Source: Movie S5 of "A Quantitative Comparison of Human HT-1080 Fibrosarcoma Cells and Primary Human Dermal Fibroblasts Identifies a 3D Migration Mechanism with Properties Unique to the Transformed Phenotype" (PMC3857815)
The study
The authors compare the migration, shape and adhesion of these tumour cells and normal fibroblasts on 2D peptide surfaces and inside 3D hydrogels of defined composition ("synthetic ECM").

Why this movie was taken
It gives a close, high-time-resolution view of one HT-1080 cell inside synthetic ECM. The gel is 40 mg/mL 8-arm PEG-norbornene (20,000 MW), with 50% crosslinking by a peptide that matrix metalloproteinases can cut, and 500 µM of the adhesion peptide CRGDS. Its mesh is tens of nanometres wide. No inhibitor is mentioned. Single greyscale panel, apparently transmitted light, with no fluorescent marker; labelled "HT-1080". The printed clock (Hr:Min:Sec) runs from 00:00:00 to 02:48:30. The caption gives 15 s per frame, but about half the file's frames are duplicates, so distinct images may be about 30 s apart. Scale bar 25 µm.

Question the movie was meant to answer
How do the outline and surface of the cell change over time in the gel, in which parts of the cell, and does the cell change position?

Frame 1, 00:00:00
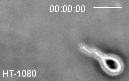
A single HT-1080 fibrosarcoma cell sits fully enclosed in a synthetic gel whose mesh, tens of nanometres wide, is far too fine for a cell or even a thin protrusion to squeeze through unaided. To advance it must cut the crosslinking peptide with matrix metalloproteinases, or push the network aside. Its integrins can grip the tethered CRGDS, while actin polymerisation extends the membrane and actomyosin contraction pulls on adhesions and raises pressure inside the cell. In other 3D matrices, tumour cells shift between elongated, adhesion- and protease-dependent movement and rounded movement driven by blebs, where pressure lifts membrane off the cortex. The movie tests which surface activities this cell uses, where, and whether they carry it forward.

At the start the cell is already polarised: a rounded body roughly 15–20 µm across tapers into one process of about 20–25 µm, with no other large extension. The process has an uneven, lumpy outline, which could be small blebs or ruffles, whereas the body's edge is smooth, though its bright rim is partly optical halo. The gel beyond the tip looks featureless, with no resolvable track. One frame cannot show whether the process is a leading protrusion or a trailing tail; I would guess leading.

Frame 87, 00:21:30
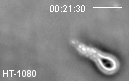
The cell is migrating process-first. The rear and body advance about 4 µm towards the process while the tip gains about 7–8 µm, and this settles the earlier question: the process is the leading protrusion. The movements are not in step. Tip and body both move forward early on, the blunt tip then stalls from about 7 to 13 min, and a narrow extension grows out ahead of it from about 14 to 18 min, adding roughly 5 µm before it too slows. The body gains only about 1 µm after 14 min.

That sequence fits a thin actin-driven probe entering gel that proteases have loosened near the tip, with contraction bringing the body up behind, though neither proteolysis nor force is visible here.

Behind the new tip the process thickens and its lumpy, granular texture keeps rearranging, while the body and rear stay smooth. Surface activity is therefore concentrated at the front. The lumps may be small blebs or ruffles, or organelles moving into the process. Cytoplasm is probably flowing forward as the process widens into the body.

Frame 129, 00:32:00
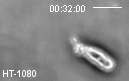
The cell is now moving its bulk into the path its process opened. For about 7 min little advances except at the front. Then, between 28:30 and 32:00, the smooth-edged body extends quickly into the base of the process, turning from a teardrop into a narrower cigar, and its dark interior stretches, with the front dark spot moving about 5 µm in 1.5 min. The rear follows by only about 3 µm over the whole interval, so this is mostly forward redistribution, probably of cytoplasm and perhaps the nucleus, which is unlabelled. Rear actomyosin squeezing or frontal pulling on CRGDS adhesions could drive it; the images cannot separate them.

The tip gains only about 1 µm but changes route. A second point, faint beside the first at the start, stands out by about 23–26 min, so the front is briefly two-pronged; from about 29 min the second prong brightens and lengthens while the first fades. The tip thus ends on a new heading, about 30° or more off the body axis. The cell seems to test two routes and commit to one, perhaps the softer or better digested. Lumpy, changing surface activity is now confined to this shorter front, sharply set off from the smooth body by a narrow neck.

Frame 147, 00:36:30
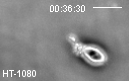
The cell is now retracting its rear, completing the step begun when its bulk moved forward. The trailing end advances about 9 µm, with more than half of that in the first 2 min, while the neck stays nearly fixed. The body shortens from about 32 to 23 µm and widens slightly, so the front probably holds as an anchor while rear adhesions release and actomyosin, with some elastic recoil, draws the stretched body in. The rear briefly narrows to a blunt point before rounding, as if its last attachment let go, though no tether is visible. The paired dark spots inside also draw together and shift forward, showing that the contents move too.

The tip gains only about 2 µm on its new heading, but swells into a smoother knob. Pressure from the contracting rear could be inflating it like a bleb; actin-driven spreading is equally possible. The neck keeps its lumpy, changing texture, while the body's surface stays smooth, so rear retraction occurs without obvious blebbing there.

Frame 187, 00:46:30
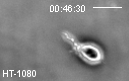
The cell is starting another cycle: the front extends again while the body follows slowly, without a second abrupt rear retraction. The process advances about 5–6 µm in 10 min at a fairly steady pace, and the swollen knob lengthens into a finger lying closer to the body axis. Such slow, sustained growth weakens my bleb idea for the knob, since in other cells blebs usually expand and retract within a minute or two. It better fits actin-driven extension, probably paced by local gel digestion, though pressure may contribute.

The rear gains only about 3–4 µm, quickest in the first 1.5 min, probably the end of the earlier contraction; the body stays compact and smooth.

The lumpy mass on one side of the neck shrinks, leaving a fine side spike, while bright granules line up along the process. The cell is probably withdrawing side protrusions and committing material to one front. The spike, and a fainter wisp at the rear, could be retraction fibres still held at CRGDS sites, or small new protrusions.

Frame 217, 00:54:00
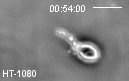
The cell is continuing its protrusion phase, with the rear following more slowly. The process tip advances about 6–7 µm over 7.5 min without clear retraction, somewhat faster than before, and curves onto a slightly different heading. The rear gains only about 1 µm by 50 min, then a little over 2 µm in the next 4 min. This gentler catch-up leaves the process longer and the body compact, unlike the earlier abrupt retraction. Front extension and rear contraction therefore seem only loosely coupled; actin growth into digested gel probably leads, with contraction following.

Bright granules stay aligned in the process and shift forward with it. One becomes larger and rounder by 54 min, perhaps a vesicle enlarging, granules merging or a change in focus.

The side spike persists, but its end condenses into a small bead by 53 min. It could be a beading retraction fibre, a tiny bleb or a shed fragment. The larger body surface remains smooth, so visible remodelling is still concentrated at the process and neck.

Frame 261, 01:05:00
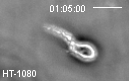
The cell is still in its protrusion phase, lengthening the process from about 20 to nearly 30 µm without another abrupt rear retraction. The tip gains roughly 10 µm in 11 min, quickening to about 60 min, pausing for a minute or two, then growing again, and ends thin and tapered. No retraction follows, so the advance still fits actin-driven extension, with pauses perhaps set by local gel digestion or new adhesion.

The largest bright granule moves only about 2 µm, so most lengthening lies ahead of it; the process is not simply being pushed forward as a unit.

The rear gains 2–3 µm, about half of it in the last 4 min. By 65 min the front of the body and its dark interior taper into the neck, resembling the teardrop that preceded the earlier forward surge, so bulk transfer may be starting again.

The side bead fades but drifts forward slightly with the cell, making a detached fragment less likely. The rest of the body stays smooth, with no clear blebs.

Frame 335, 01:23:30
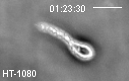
The cell is still in its protrusion phase, and the bulk transfer I thought might be starting has not followed. The teardrop body stays behind the neck while its rear creeps forward only about 2–3 µm. The tip gains about 7 µm, so the process reaches roughly 35 µm, suggesting that narrowing of the body front alone does not trigger a surge.

Tip growth is stepwise. The thin tip of 65 min fills into a blunt, rounded end by about 71 min, nearly stalls from 74 to 77 min, then sends out a new tapered point by 80:30. This repeats the earlier stall-then-probe pattern: actin probably drives a fine probe into loosened gel, then cytoplasm fills and widens the channel. Granules spread along the whole process and keep rearranging, consistent with that filling.

The side spike and bead fade out by 74 min, leaving a smoother neck flank. The cell probably withdrew them, though loss of focus is possible. The body still shows no clear blebs.

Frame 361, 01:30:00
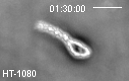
The cell has shifted from extending its front to bringing its body up behind a nearly stationary process. The tip makes no clear net gain: its fine point is withdrawn or filled into a blunt end by 86 min, with only a slight setback that is later recovered. The rear creeps forward about 1 µm by 87 min, then gains nearly 2 µm more by 90 min and narrows to a blunt point.

The body's widest part moves toward the neck, and its front changes from a long taper to a broader shoulder. Inside, the dark region that lay behind a paler spot now lies ahead of it, about 5 µm further forward, so the contents are rearranging as well as being carried along. Rear actomyosin probably squeezes cytoplasm, and perhaps the nucleus, forward while the process anchors at CRGDS sites; pulling from the front is also possible. The delayed bulk transfer may now be starting, but nothing has yet passed through the neck as a clear surge.

Granules still rearrange in the process, while the body shows no clear blebs even as its rear narrows.

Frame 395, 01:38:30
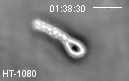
The cell is drawing in its rear while its front inches forward, easing from a brisk start into slow gliding rather than the surge and abrupt retraction of the first cycle. The rear advances about 5 µm in 8.5 min, more than half of it in the first 3 min, while the tip gains about 3 µm, also fastest at first. The body shortens from about 23 to 20 µm and its pointed rear rounds off by about 37 min. The neck creeps forward by roughly 2 µm, leaving the process about the same length.

The bulk transfer I expected has again not occurred: the body compacts behind the neck without spilling into it. Rear actomyosin probably contracts as adhesions release gradually, while the neck or the undigested gel around it may limit passage of the cell's bulk, perhaps the nucleus. The interior resolves early into one compact dark spot that moves forward with the body, though this contrast depends on shape and focus.

Granules keep regrouping along the process, so its contents remain mobile; the contracting body shows no clear blebs.

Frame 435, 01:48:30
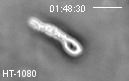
The cell is now gliding nearly as a unit, with front and rear advancing almost in step rather than alternating. The tip gains about 4 µm, mostly after 40 min past the hour, and the rear follows by about 3 µm at a similarly gradual pace. Protrusion and contraction are probably running together here, so the strict two-phase cycle seen early is only one of this cell's modes.

The body narrows and its rear becomes a blunt point from about 45 min, while the process thickens midway along. Cytoplasm is probably seeping forward through the neck, although no surge appears. The dark interior moves forward with the body, then breaks up, with a paler spot behind it; this could be rearranged contents or altered optics in a thinner body.

The tip rounds into a knob behind a slight constriction, perhaps where gel is less digested. Small irregularities on the process flank come and go within minutes, as ruffles or tiny blebs might, while the body remains smooth.

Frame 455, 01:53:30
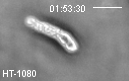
The cell is finally moving its bulk through the neck, the transfer I expected from about 65 min. The body first compacts into a rounder oval behind the neck until about 51 min past the hour. Its front then pushes into the neck from about 52 min, most abruptly in the last 30 s. The teardrop becomes a bent cigar of nearly even width, and its single dark spot stretches forward into two paler patches, much as in the first surge.

The rear advances steadily by about 4 µm and the tip by about 3 µm, so neither jumps with the body front. Actomyosin squeezing probably builds pressure until the bulk, perhaps including the nucleus, deforms into a channel widened by digestion; frontal pulling remains possible. The body bends along the process's course, which supports reuse of that path.

The constriction behind the tip fills out early, leaving a more uniform process whose granules keep rearranging. The body stays smooth, without clear blebs.

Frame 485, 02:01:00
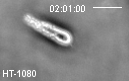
The cell completes its bulk transfer with a very quick rear retraction, then begins a second forward push. The rear jumps about 4 µm in the first 30 s, the fastest move so far, and the bent cigar shortens into a rounded body with one compact dark spot, now in line with the process. As in the first cycle, rear adhesions probably release and actomyosin, with some elastic recoil, pulls in the stretched body. The nucleus may contribute: in HT-1080 cells in collagen, a squeezed nucleus that rounds up again accompanies a forward jump (PMC6627020), but it is unlabelled here.

The rear then nearly stalls until about 58:30. By 02:01 the body narrows, its smooth edge reaches further into the process, and its dark interior stretches forward, while the rear gains only about 2 µm. This surge follows the last by minutes rather than over an hour, perhaps because the channel is already widened. The tip gains roughly 2 µm by about 56 min, then holds, possibly as an anchor.

A faint, fine spike appears at the rear as soon as it has jumped, at about 54 min, and is clear from about 58:30. Its timing suggests a retraction fibre still held at CRGDS. The body still shows no clear blebs.

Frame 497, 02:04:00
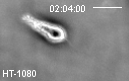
The cell completes its second push with another rear retraction, now only minutes after the last, and the front keeps growing while the rear shortens. The rear advances about 6 µm in 3 min, fastest between about 01:30 and 02:30 past the hour, while the tip gains roughly 2 µm. The cigar shortens into a broader-backed teardrop, and its stretched interior gathers into one compact dark spot about 6 µm further forward. As before, actomyosin contraction with some elastic recoil probably draws in the body, while front adhesions hold.

The rear spike lengthens into a fine thread several micrometres long, trailing back over ground the rear has just left. The cell therefore seems to be drawing it out as it retracts, which strengthens the retraction-fibre reading: membrane probably still held at CRGDS sites while the bulk pulls away. The thread has not stopped the retraction.

Granules keep rearranging in the process, whose tip tapers slightly; the body stays smooth, without clear blebs.

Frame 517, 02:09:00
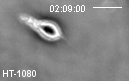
The cell is packing its body forward against the neck while its rear keeps drawing in, now more gradually than in the two abrupt retractions. The rear advances about 4–5 µm over 5 min and the tip roughly 2–3 µm. The neck stays nearly fixed, so the long taper becomes a broad shoulder and the body turns lemon-shaped, its widest part shifted forward. A second dark spot strengthens ahead of the first by about 06 min past the hour, and the two merge into one large dark region by 08 min. Contents are therefore probably moving forward and gathering there, though a rounder body also changes contrast.

This resembles the shoulder of 90 min: actomyosin squeezing probably drives the bulk against a neck that limits its passage, while the process anchors ahead. No surge passes through yet; the process looks slimmer, with granules still rearranging.

The rear thread persists, and the rear sharpens to a point where they join, as expected if it is under tension from CRGDS attachments. The body shows no clear blebs.

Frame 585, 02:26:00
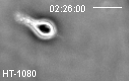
The cell has gone back to slow gliding, with no third surge. The rear advances about 5 µm over 17 min, gradually and mostly before about 18 min past the hour, and the tip about 4 µm, in small steps with pauses. The neck moves forward too, so the process keeps roughly its length. Protrusion and contraction again seem nearly balanced, with pace probably set by gel digestion and adhesion turnover. The forward packing seen at 02:09 therefore did not force the bulk through; the body instead rounds behind a smooth, tapering neck.

The merged dark region splits into two spots by 15 min, then largely rejoins by 26 min, so its merging was not a reliable sign of bulk transfer; rearranged contents or focus could explain it.

The rear point rounds off while its thread becomes fainter and shorter, consistent with lower tension and partial release or resorption of a retraction fibre, though defocus could hide part of it. Granules still rearrange in the process, and the body shows no clear blebs.

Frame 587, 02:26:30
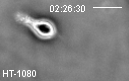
The cell holds its position and overall shape over these 30 s: tip, neck and rear show no clear displacement. That fits the slow gliding phase, whose average of roughly 0.3 µm per minute would give only about 0.15 µm here, too little to resolve. This interval therefore cannot distinguish a pause from continued slow movement, but it rules out a surge or abrupt rear retraction.

The process still changes while the body stays put. Its granules shift slightly, and its flank just ahead of the neck becomes a little more ragged, perhaps from a small ruffle, a tiny bleb or moving organelles; one frame cannot show whether this persists. Local actin turnover and organelle traffic probably continue without net advance. The body remains smooth and the faint rear thread persists. The two-lobed dark interior looks slightly more unified, but that is too small to count as transport.

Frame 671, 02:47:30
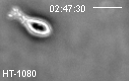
The cell is now broadening its front into a fork while its bulk starts forward again. The process swings one side of its tip outward by about 33 min past the hour and shows a second point by 37 min. Both persist and separate into two short lobes, with a net advance of roughly 6 µm. That persistence fits actin-driven probing of two routes, with gel digestion or CRGDS grip probably deciding which survives, better than brief blebs. Granules reach both lobes, so neither is an empty spike.

The body moves little at first, then narrows from about 40 min. By 47:30 it is a slim spindle whose smooth front has pushed into the former neck, and its dark interior has stretched into two lobes, about 5 µm further forward overall. The rear gains roughly 4 µm, fastest in the last few minutes. This resembles the earlier bulk transfers but is gentler, probably actomyosin squeezing with frontal pull.

The rear thread is gone by about 37 min, consistent with release or resorption, or loss of focus. The body shows no clear blebs.

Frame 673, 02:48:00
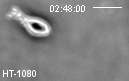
The cell is pulling in its rear while its forked front holds. The trailing edge advances nearly 1 µm in 30 s and the neck stays fixed, so the body shortens slightly. That pace, between 1 and 2 µm per minute, is several times faster than slow gliding but below the peaks of the earlier abrupt retractions, which reached 4 µm per minute or more. It could be the start of the rear-retraction phase that followed earlier forward pushes: actomyosin contraction and some elastic recoil probably draw in the rear while front adhesions hold, but one interval cannot show whether it continues.

The two-lobed dark interior becomes one compact spot, mainly because its rear end moves about 1–1.5 µm forward while its front end hardly moves. Contents are probably gathering forward as the body shortens, though this contrast has proved sensitive to shape and focus.

Both front lobes persist, so the cell has not yet committed to one route; one lobe may reach slightly further, but barely measurably. Granules regroup behind the fork, and the body shows no clear blebs.

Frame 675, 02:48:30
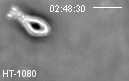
The cell is continuing to draw in its rear while the forked front holds. The trailing edge advances roughly 1 µm in 30 s, at least as fast as the step before, so the retraction is sustained and may be speeding up, though the movie ends before it can be compared with the earlier abrupt ones. The dark interior moves forward by about 1 µm while the neck stays nearly fixed, so contents again shift towards the front, probably under actomyosin contraction against anchored front adhesions. A faint stub at the rear may be a new retraction fibre, but it is barely above background.

Both lobes persist, leaving the choice of route open. Bright granules regroup, one now lying beside the neck and another in one lobe, so the process interior remains mobile.

Adding up the steps, the cell has moved its whole bulk roughly 70 µm in under three hours, about 0.4 µm per minute. Surface remodelling stayed mostly at the front and neck, while the body remained smooth without clear blebs. That argues against movement driven by body blebs and favours one persistent leading process, probably advancing through protease-cut gel. It does not exclude small blebs or internal pressure at the front, where the lumps are too fine to identify; neither proteolysis nor force was imaged.

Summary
HT-1080 migrates by holding one leading process ahead of a smooth, compact body. Actin probably extends the process into gel loosened by proteases, CRGDS adhesions anchor it, and actomyosin brings up the rear; none of these was imaged here, but in this study's companion movies HT-1080 cells in similar gels largely stay in place under an MMP inhibitor and move less under a myosin II inhibitor. In the first cycle, the process probed ahead (0–22 min), the front briefly had two prongs and kept one (about 23–32 min), the bulk moved forward (28–32 min), and the rear retracted about 8–9 µm (32–36 min). The cell then mainly lengthened its process, which reached about 35 µm by 83 min while the body lagged. From about 87 min the rear caught up, and by 01:48 front and rear glided nearly in step. Two quick cycles followed: the bulk entered the neck at 01:52–01:53 and again near 02:01, each time followed by rear retraction, the first a jump of about 4 µm in 30 s. Slow gliding resumed until about 02:26. The front then forked from about 02:33, the body narrowed and pushed forward by 02:47, and the rear was retracting again when the movie ended.

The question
The movie clearly shows that the cell changes position: its body moves roughly 70 µm (about 0.4 µm per minute; compare 00:00:00 with 02:48:30). One out-of-focus object shifts 8–10 µm the same way, so some drift is possible, but that is a small part of the total, and front and rear move at different times. The outline changes mostly at the process and neck, which extend, swell, roughen, taper and fork (00:54:00, 01:48:30, 02:48:30). The body alternates between teardrop, cigar and oval shapes, but keeps a smooth edge without clear blebs. The nature of the surface activity is only partly answered: the front's lumps could be ruffles, small blebs or organelles, features under about 1 µm are not resolved, and briefer events could fall between frames. Another HT-1080 cell in the same gel (Movie S6) is described as having bleb-like bulges at its front, so pressure may contribute here too.

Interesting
1. The bulk passes the neck intermittently: it surged at about 30, 113 and 121 min, yet compacted there at 90 and 129 min without passing. The nucleus may be limiting passage until the gel is digested or pressure builds; in collagen, HT-1080 cells also move in jumps as a squeezed nucleus rounds up again (PMC6627020). Confidence is moderate for the stepwise pattern, low for the cause. Label nucleus and myosin, and vary crosslinking or inhibit proteases.

2. The cell keeps one front and a similar overall heading in gel with no visible track ahead, although its tip splits twice: an early pair of prongs resolves to one (23–32 min), and the late fork is unresolved. Its own digestion or internal polarity may sustain direction. Confidence is high for this cell, low for the mechanism. Track many cells with a protease-activated fluorescent crosslinker, and follow which prong survives.

3. A rear thread appears with the jump at about 01:54, lengthens during the next retraction (about 02:01–02:04), points the rear at 02:09:00, and disappears by about 02:37. A fainter wisp also follows the first retraction (about 36–48 min). They are probably retraction fibres held at CRGDS. Confidence is moderate. Image membrane and integrin at high resolution, lower CRGDS, and cut the thread by laser to test for recoil.

